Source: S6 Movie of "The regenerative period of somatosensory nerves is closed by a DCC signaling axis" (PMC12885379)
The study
The authors use a laser to cut the centrally-projecting axons of dorsal root ganglion (DRG) neurons in living, anaesthetised zebrafish larvae of different ages, film what follows, and test how signalling through DCC, cAMP and Rac1 affects it.

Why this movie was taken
It belongs to a set comparing growth cone actin after axotomy under different treatments. This 3 dpf Tg(sox10:Gal4+myl7:GFP);(UAS:LifeAct-GFP) larva was bathed in the Rac1 inhibitor NSC23766 (1 µM in 1% DMSO) from shortly before the cut; the control is DMSO alone. One DRG's central axon was cut. LifeAct-GFP (shown in grey) labels filamentous actin in DRG cells, including the growth cone; other cells in view are also labelled. A red open circle, added by the authors in part of the movie, marks the growth cone of the cut axon. Single panel, 40 µm z-stacks (1 µm steps), apparently shown as maximum projections, every 5 min. Filming starts 0.1 h after the cut; the printed clock runs 00:00:00 to 22:05:00 (the caption says 23 h). Scale bar 10 µm.

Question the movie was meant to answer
With Rac1 inhibited, what do the cut axon's growth cone and its actin signal do over time, and where?

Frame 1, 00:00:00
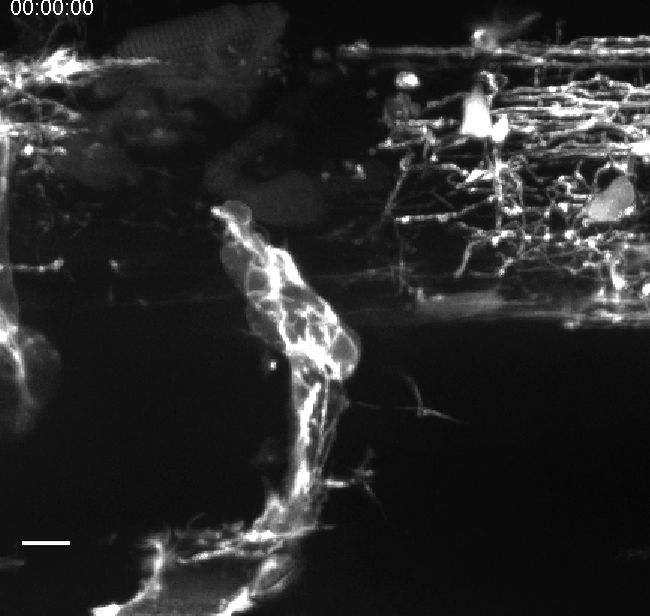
The system is a dorsal root ganglion (DRG), whose sensory neurons send one axon outward to the periphery and another dorsally into the spinal cord through the dorsal root entry zone. In other work on larval zebrafish, pioneer DRG axons crossed this boundary using concentrated, invadopodia-like actin at the growth cone, and Rac1 is described as driving the disassembly of such structures (PMC6362287). A cut axon must rebuild a growth cone and navigate back; untreated cut axons formed only brief actin foci, about 26 minutes long, and failed to re-enter (PMC6996490). NSC23766 therefore tests two opposite effects: losing Rac1's branched, lamellipodial protrusion, or prolonging the focal actin needed for entry.

Minutes after the cut, the central ganglion keeps its cell bodies: LifeAct outlines packed, rounded cells with strong cortical actin. Its ventral nerve is continuous, with thin branched processes reaching sideways, probably from sensory axons or associated glia. Dorsally the ganglion tapers to a short, actin-bright tip, probably the proximal stump. No labelled axon continues from it to the cord, whereas the neighbouring ganglion's central projection still rises to the dorsal tracts. Labelled cord axons are sparse above the stump and dense on either side; laser damage or patchy expression could explain that gap. I see no spread growth cone yet, and a single frame cannot show whether the tip is retracting or already rebuilding.

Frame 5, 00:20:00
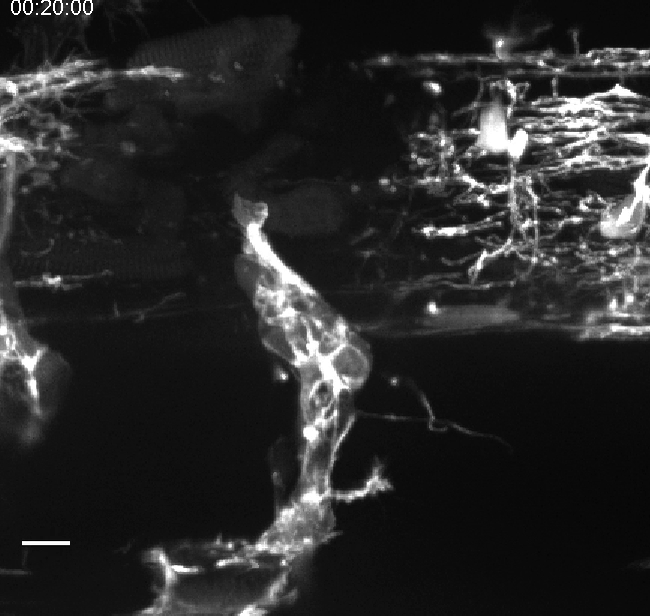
The cut stump is now rebuilding rather than retracting. By about 10 minutes, LifeAct-labelled actin has gathered into a thick cable through the dorsal ganglion. A narrow process then pushes out past the cell bodies, and by 20 minutes its end flares into a short, cup-like tip, a few micrometres nearer the cord once whole-sample drift is allowed for. This is probably a new growth cone, although a sox10-lineage glial process at the same place could look similar. It has not reached the labelled cord axons.

Actin is therefore still being assembled and drives protrusion under NSC23766. Residual Rac1, Cdc42 or formins could support this; the movie cannot say which, or whether the tip is smaller than in controls.

Elsewhere, a thin process from the ventral nerve lengthens by several micrometres. Within the cord, a faint process at the edge of the sparse region disappears while neighbouring branches brighten and remodel, so actin dynamics are not globally frozen.

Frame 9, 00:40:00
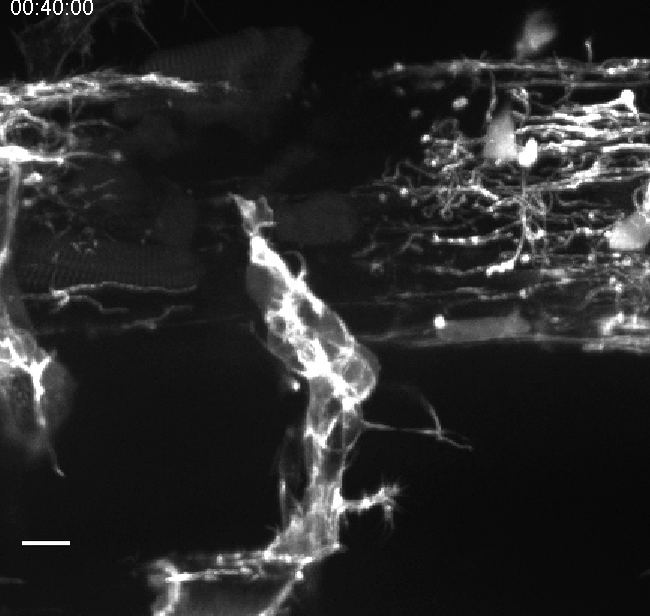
The putative growth cone keeps exploring, with only a small net advance. Its LifeAct-labelled tip changes from a blunt cup to a compact end, becomes a sharp spike by 35 minutes, then carries both a spike and an uneven side lobe by 40. Allowing for sample drift, the leading edge gains only a few micrometres toward the cord and still does not join its labelled tracts. Actin therefore turns over within minutes under NSC23766. The spike suggests bundled filaments, which formins or Cdc42 could support, but a brief lobe shows that broader protrusion is not abolished.

A fine curved process also emerges from the dorsal flank of the ganglion, while the ventral nerve's long side process shortens by roughly 10 µm, reversing its earlier growth. In the cord, fine processes curl into the sparse region. Their branching from labelled cell bodies fits sox10-positive oligodendrocyte-lineage cells, so my earlier "cord axons" was probably too broad.

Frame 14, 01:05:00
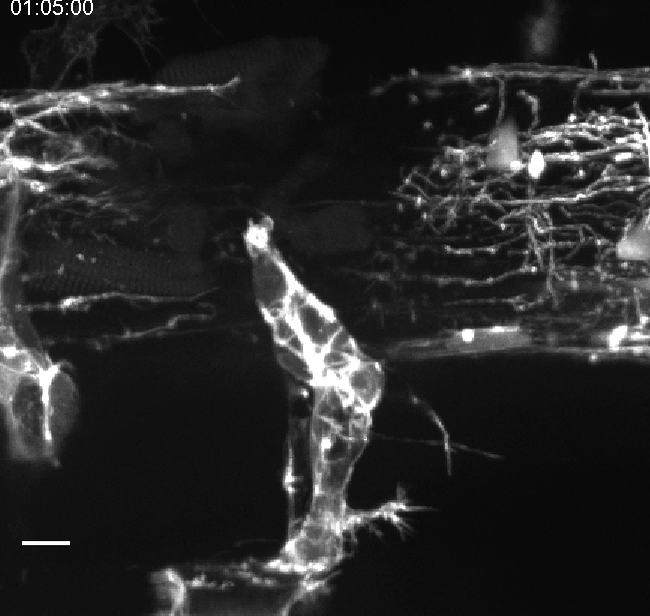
The putative growth cone now stalls, alternating between exploring and contracting. Its spike and lobe persist briefly, then around 50 minutes LifeAct concentrates in a rounded tip. A spike and lobe reappear at 55 minutes, but by 65 minutes the end is a compact, actin-bright knob that has lost roughly 2 µm of reach once drift is allowed for. Filaments are thus probably being drawn into a dense core by contraction or retrograde flow faster than protrusion persists. Focal actin can resemble an invasive structure, but here it coincides with withdrawal, and no process enters the cord. Without the control, this stall cannot be assigned to Rac1.

Protrusion continues elsewhere: the ventral nerve's lower side branch spreads fine spikes, one several micrometres long, and its longer side process regrows. In the cord, an oligodendrocyte-lineage cell loses a thick, bright branch end while thinner branches lengthen beside it. The stall is therefore local, not a general loss of actin dynamics.

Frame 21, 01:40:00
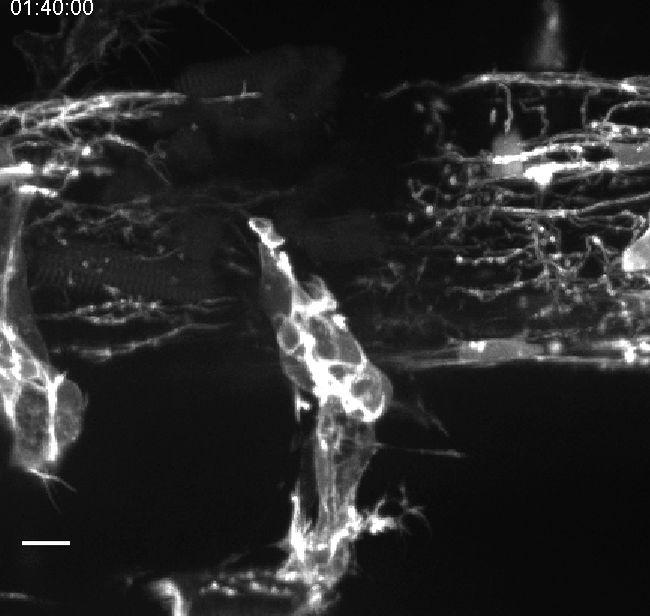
The growth cone resumes protrusion but does not hold the ground it gains. Its compact knob opens into a lobe and spike by 75 minutes, and by 80 the tip forms a narrow, actin-rich finger 3-4 µm farther toward the cord, allowing for drift. About half or more of that reach is lost by 90 minutes. At 100 minutes the tip is slender, with LifeAct broken into patches. The earlier knob was therefore a transient contraction; actin still reassembles under NSC23766, and poor adhesion or rapid retrograde flow could explain why protrusions do not last. I see no entry.

From 80 minutes, the ganglion's dorsal flank pushes out a bright, ruffled protrusion that enlarges, probably from a satellite glial cell or a neuron sprouting off course. Broad protrusion is thus still possible in this tissue. The ventral side branch collapses to a knob, then fans out again.

In the cord, fine processes reach from the neighbouring segment into the sparse region near the tip, without a visible connection.

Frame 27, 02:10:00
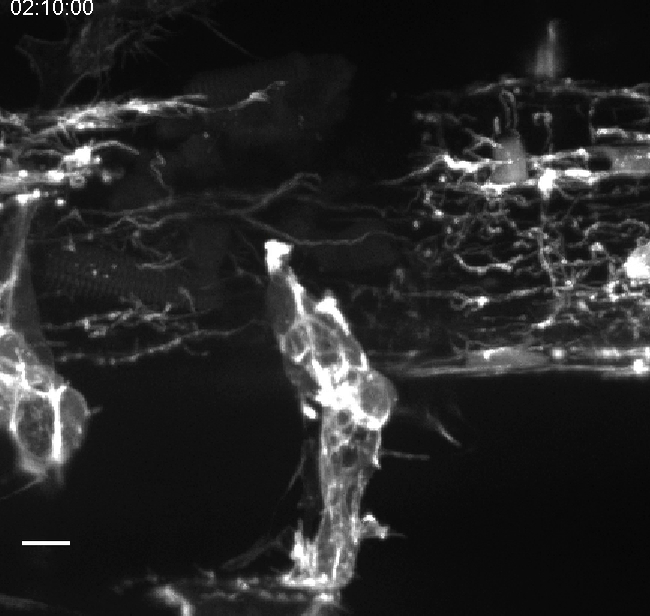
The growth cone runs another cycle of probing and collapse, so it still cannot hold ground under NSC23766. Its patchy tip reopens into a rounded lobe, then tapers into a thin spike by 120 minutes, several micrometres nearer the cord. At 125 minutes it splits into a spike and a lobe pointing apart, probably competing for direction. By 130 minutes both are gone and LifeAct is packed into a blunt, bright knob slightly behind its position at 100 minutes. This second dense knob again coincides with withdrawal, which supports contraction or retrograde flow over a stable invasive focus. I see no entry.

The flank protrusion, which I described as enlarging, subsides to a low, bright ridge, and the ventral side processes shorten.

In the cord, fine processes now span much of the sparse region, one passing beside the tip in projection without clear contact. They are probably oligodendrocyte-lineage; nearby, a long, straight process disappears between 110 and 115 minutes. Cord processes can thus extend and be lost while the cut axon stalls.

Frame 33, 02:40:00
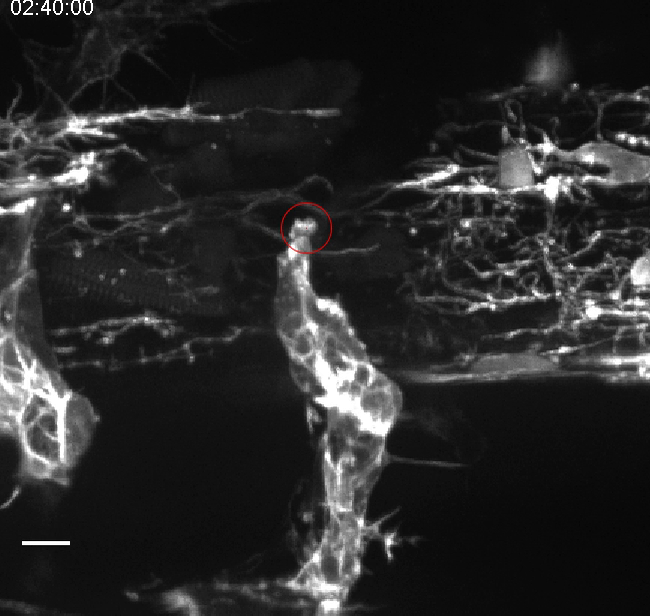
The growth cone breaks out of its stall and now holds the ground it gains. The knob persists at 135 minutes, then by 140 a dim, rounded lobe pushes beyond the bright neck. LifeAct fills the lobe by 150 minutes and by 160 is concentrated in small bright patches at its front, roughly 5-6 µm nearer the cord than at 130, allowing for drift. Actin is thus probably being reassembled in the new protrusion while adhesion resists its withdrawal. The authors' circle, present from 140 minutes, supports calling this the growth cone. Broad protrusion evidently survives NSC23766. The tip now overlaps cord processes in projection, but I cannot confirm contact, and I see no axon continuing into the tracts.

The ventral nerve's lateral process roughly doubles in length by 155 minutes, then partly retracts. A dorsal tract process from the neighbouring segment extends about 10 µm into the sparse region, mostly after 145 minutes; it could be a sensory axon or oligodendrocyte-lineage.

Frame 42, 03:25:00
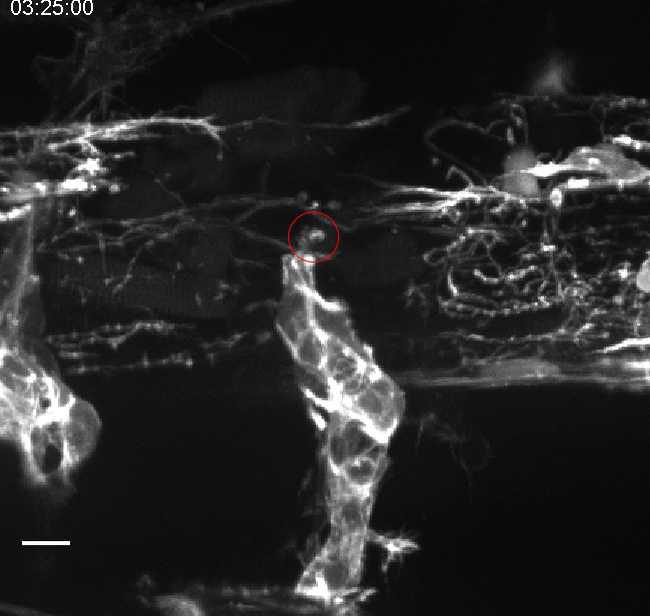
The growth cone keeps the reach it gained but stops advancing, and its actin shrinks to a smaller focus. At 170-175 minutes LifeAct shifts toward the neck while a short hook remains ahead of it. By 190 minutes it has condensed into a spot at the front, which persists to 205 minutes as an irregular patch on a dimmer shaft. Once drift is allowed for, the tip has hardly moved. Unlike the earlier knobs, this focus does not accompany withdrawal, so adhesion is probably holding the tip while little new protrusion forms. It could be an early invasive structure, but it is small and I see no entry.

The dorsal tract process extends roughly 15 µm farther past the stalled growth cone, making a growing axon more plausible, though unproven. Oligodendrocyte-lineage branches curl into new loops, while a fine process beside the tip disappears by 190 minutes. The ventral nerve's lateral process also retracts by 180 minutes. The growth cone's pause is therefore not a general arrest of actin-driven growth.

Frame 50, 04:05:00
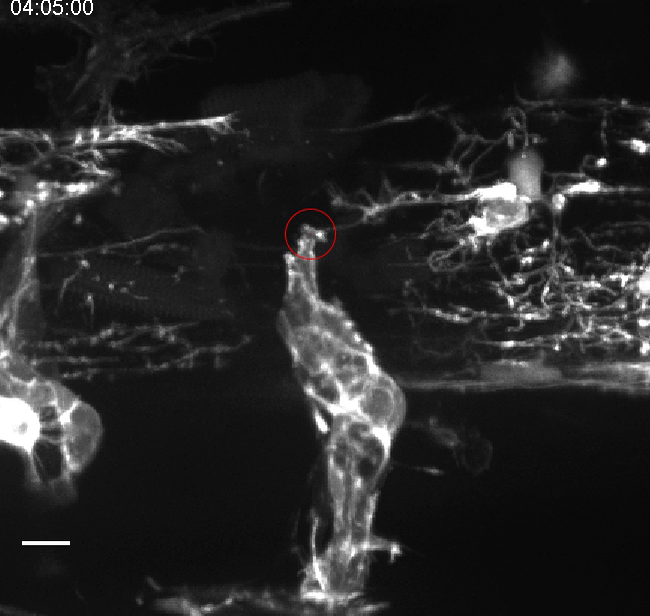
The growth cone keeps reorganising its actin but still makes no net advance. The focus brightens and widens into a patch by 220 minutes, then becomes a curved tip around 240 and a small fork on a brighter shaft by 245. Its position barely changes, so an early invasive focus looks less likely: the actin is reshaped rather than held as one stable point. I see no entry.

The fastest change is in the cord. An oligodendrocyte-lineage cell, probably a precursor, rounds up, concentrates actin at its rear by 220 minutes, then moves about 20 µm toward the injured segment, suggesting rear contraction. It sends a process nearly to the growth cone; attraction to the injury is possible, but in uninjured larvae of this age such precursors also migrate to the dorsal root entry zone and touch it (PMC9207214). Fine processes from the opposite segment disappear near the tip between 230 and 240 minutes.

The dorsal tract process stops being a continuous line: by 245 minutes an unlabelled gap separates its far part from the main bundle, which now ends short of the growth cone. It probably thinned and retracted, though a local depth shift could look similar. In the neighbouring ganglion, a cell becomes rounded and intensely LifeAct-bright, with thin fibres still tethering it to its neighbours, as in cells rounding up for mitosis. Contraction and migration thus persist under NSC23766.

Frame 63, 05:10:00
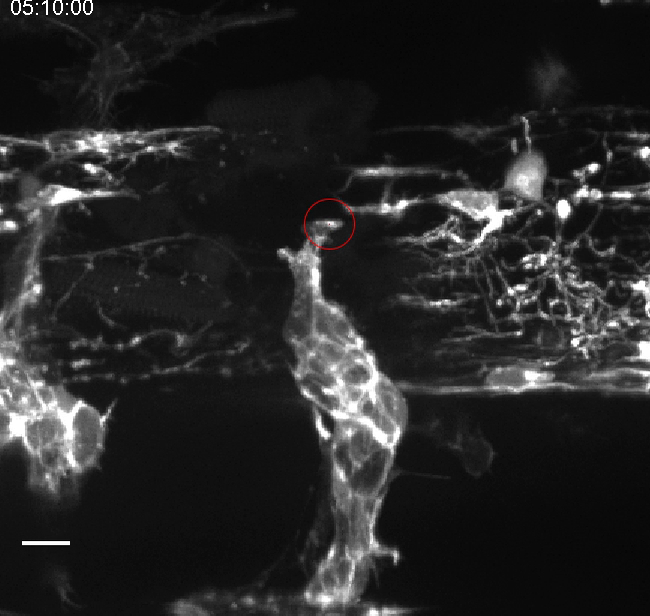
The growth cone breaks its stall by turning: instead of pushing straight toward the cord, its front now extends along the cord's long axis. The compact fork loosens by about 04:25. From 04:50 the tip becomes a narrow, LifeAct-bright bar on a dimmer neck, roughly 3 µm farther out and pointing toward the migrating oligodendrocyte-lineage cell. Actin is thus probably assembling on one side, so NSC23766 has not abolished steering. The bar is small and I cannot see it enter or join a tract. Lower on the stump, a second end widens into a short fork facing away, possibly a competing sprout or glia.

The oligodendrocyte-lineage cell concentrates actin at its rear at 04:15, then its body advances several micrometres and elongates, fitting rear contraction. Its leading process ends within a few micrometres of the growth cone in projection; contact or guidance remains speculative. The neighbouring segment's dorsal tract falls back about 5 µm more, so long processes in the cord are also unstable.

The neighbouring ganglion's bright, rounded cell loses its intense signal by 04:25. Completed mitosis is possible, but I cannot resolve daughters.

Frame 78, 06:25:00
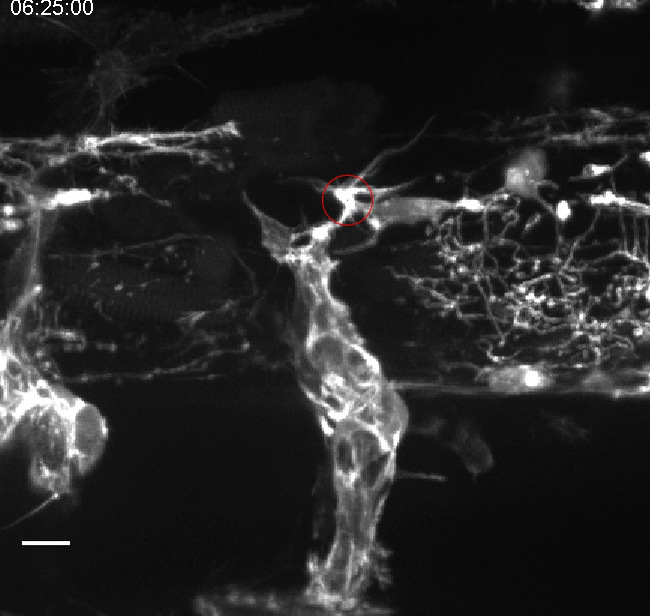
The stump and a migrating oligodendrocyte-lineage cell converge, so the brightest actin can no longer be assigned safely to the axon. At 05:35 the glial cell concentrates LifeAct at its rear, and its body then moves roughly 10 µm toward the stump, again suggesting rear contraction. By 05:40 actin flares inside the authors' circle, where the glial leading processes already reach. By 06:00-06:10 it is a mass continuous with the glial front, while the stump's own tip is set back from it, so this first flare is probably largely glial. At 06:15 the mass has almost gone and actin returns to the glial rear. By 06:25 a new star-shaped mass stands at the circle, roughly 7 µm from the earlier bar and linked to the stump, with fine processes up to about 20 µm long. It could be the growth cone spreading along a glial partner, or partly the glial leading edge; overlap in projection does not prove contact or cord entry.

The stump's second end rounds up, extends a spike by 06:10, then fans into a tapered sheet about 15 µm long, pointing away. It is now a substantial competing sprout or glial process. Both broad and spiky protrusion thus persist under NSC23766.

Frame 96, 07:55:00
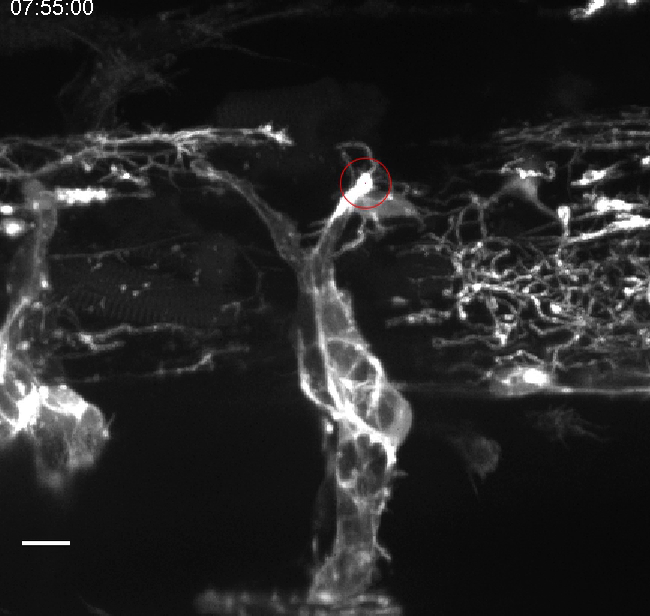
The circled actin mass stops exploring and becomes a dense, persistent focus. By 06:40 the star's long processes have largely withdrawn and LifeAct fills a compact, saturated mass that lasts through 07:40, moving about 5 µm at most. By 07:55 it narrows to a rod continuous with the stump's shaft, topped by fine looping processes. That continuity makes an axonal growth cone likelier, but the oligodendrocyte-lineage cell still abuts it and could contribute. At about 90 minutes this is the longest-lived dense focus so far, and well beyond the roughly 26 minutes reported for untreated cut axons (PMC6996490). A prolonged invasive structure is therefore plausible if Rac1-driven disassembly is blocked; stable adhesion or stalled flow could look the same, and a side view cannot show entry in depth.

The competing sprout holds its length until about 07:25, then extends roughly 10 µm in 30 minutes and becomes continuous, in projection, with the neighbouring segment's dorsal tract, which has sent branches toward it. It may be an axon reaching the cord by another route, or a glial bridge. The stump is now Y-shaped, with the actin concentrated in only one arm. The dorsal tract itself regrows about 20 µm by 07:15, then gives back nearly half.

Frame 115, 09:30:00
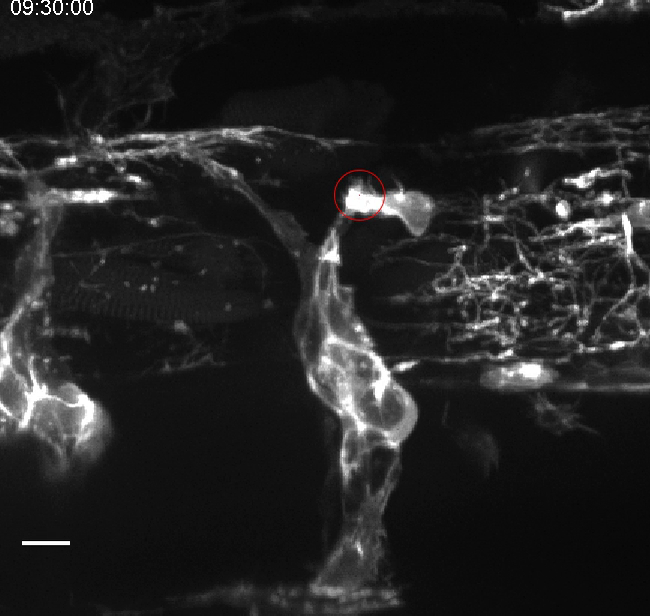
The circled actin mass aligns with the oligodendrocyte-lineage cell while its shaft from the stump thins, so its ownership becomes harder to assign. It stays saturated, sending out only short spikes, and through 08:40 still sits on a bright shaft. By 09:15 that shaft has dimmed, and by 09:30 the mass is a bar continuous with the glial body, whose far end has become broad and blunt. The stump shows a small LifeAct-bright wedge roughly 10 µm back, still joined to the mass by a continuous shaft less than half as bright as before. My earlier view that continuity favoured an axonal growth cone is therefore weakened but not overturned: this may be glial cortical actin, or an axon tip held against the glia on a thinned neck. I see no clear cord entry.

The second arm remains joined, in projection, to the dorsal tract, whose leading process extends roughly 15 µm farther, nearly spanning the sparse region. The ganglion's flank sends out a spike about 10 µm long by 09:00, which then shortens. Protrusion thus persists under NSC23766 without evident advance at the circled site.

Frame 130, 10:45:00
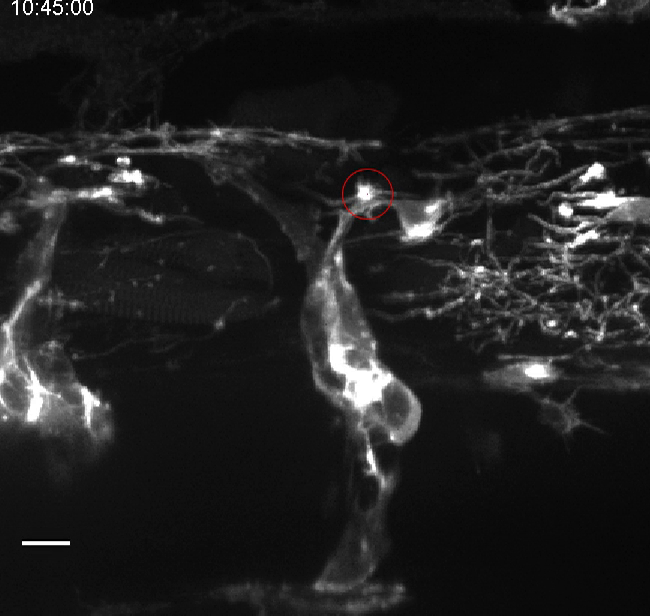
The actin partnership at the circled site comes apart. The large mass dims from 09:40, and by 09:55 a thin, LifeAct-bright process joins a small tip to the oligodendrocyte-lineage cell. From 10:10 that cell concentrates actin on its side away from the tip and briefly extends a dorsal process, while the link fades. The stump's own shaft also drops close to background around 10:05-10:25. By 10:45 a compact focus about 3 µm wide crowns a restored shaft from the stump, several micrometres from the glial body. Much of the earlier mass was therefore probably glial, with an axonal tip held against it. The small focus could be an early invasive site, but it has just formed and I see no entry.

Within the ganglion, LifeAct already rises sharply by 09:45 and stays high, and the flank spike is lost, suggesting cortical contraction or cell rearrangement. The second arm broadens into a dim sheet near its base, making a glial bridge likelier than a bare axon.

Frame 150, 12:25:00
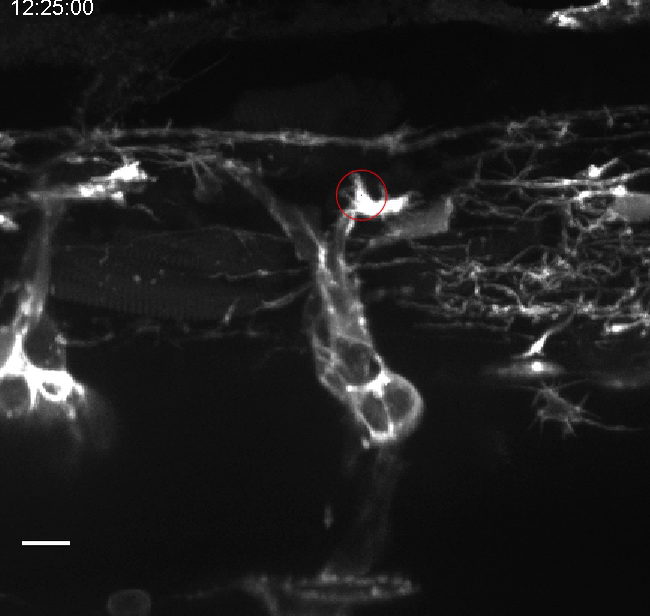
The circled site rebuilds a large actin assembly, now more likely belonging to the stump. From 11:00 the small focus grows and sprouts spikes. A thin process about 15 µm long crosses toward the second arm from about 10:55 to 11:45, then fades. Over the same period, the oligodendrocyte-lineage cell loses its bright cortical patches, dims and elongates toward the stump, so its cell body is an unlikely source of this actin. By 12:25 the mass is L-shaped, with a short dorsal spike and a roughly 10 µm arm along the cord axis above the glial cell. A glial process could still contribute to that arm. Persistent actin without much forward movement fits strong adhesion or an attempted invasion, but I see no entry.

The dorsal tract process spans the formerly sparse region and appears to join the far tract, favouring an axon.

Within the ganglion, the bright actin resolves by 11:35 into thin borders around rounded cells, probably after rearrangement; division is possible. The ventral nerve's bright process is lost and its LifeAct dims.

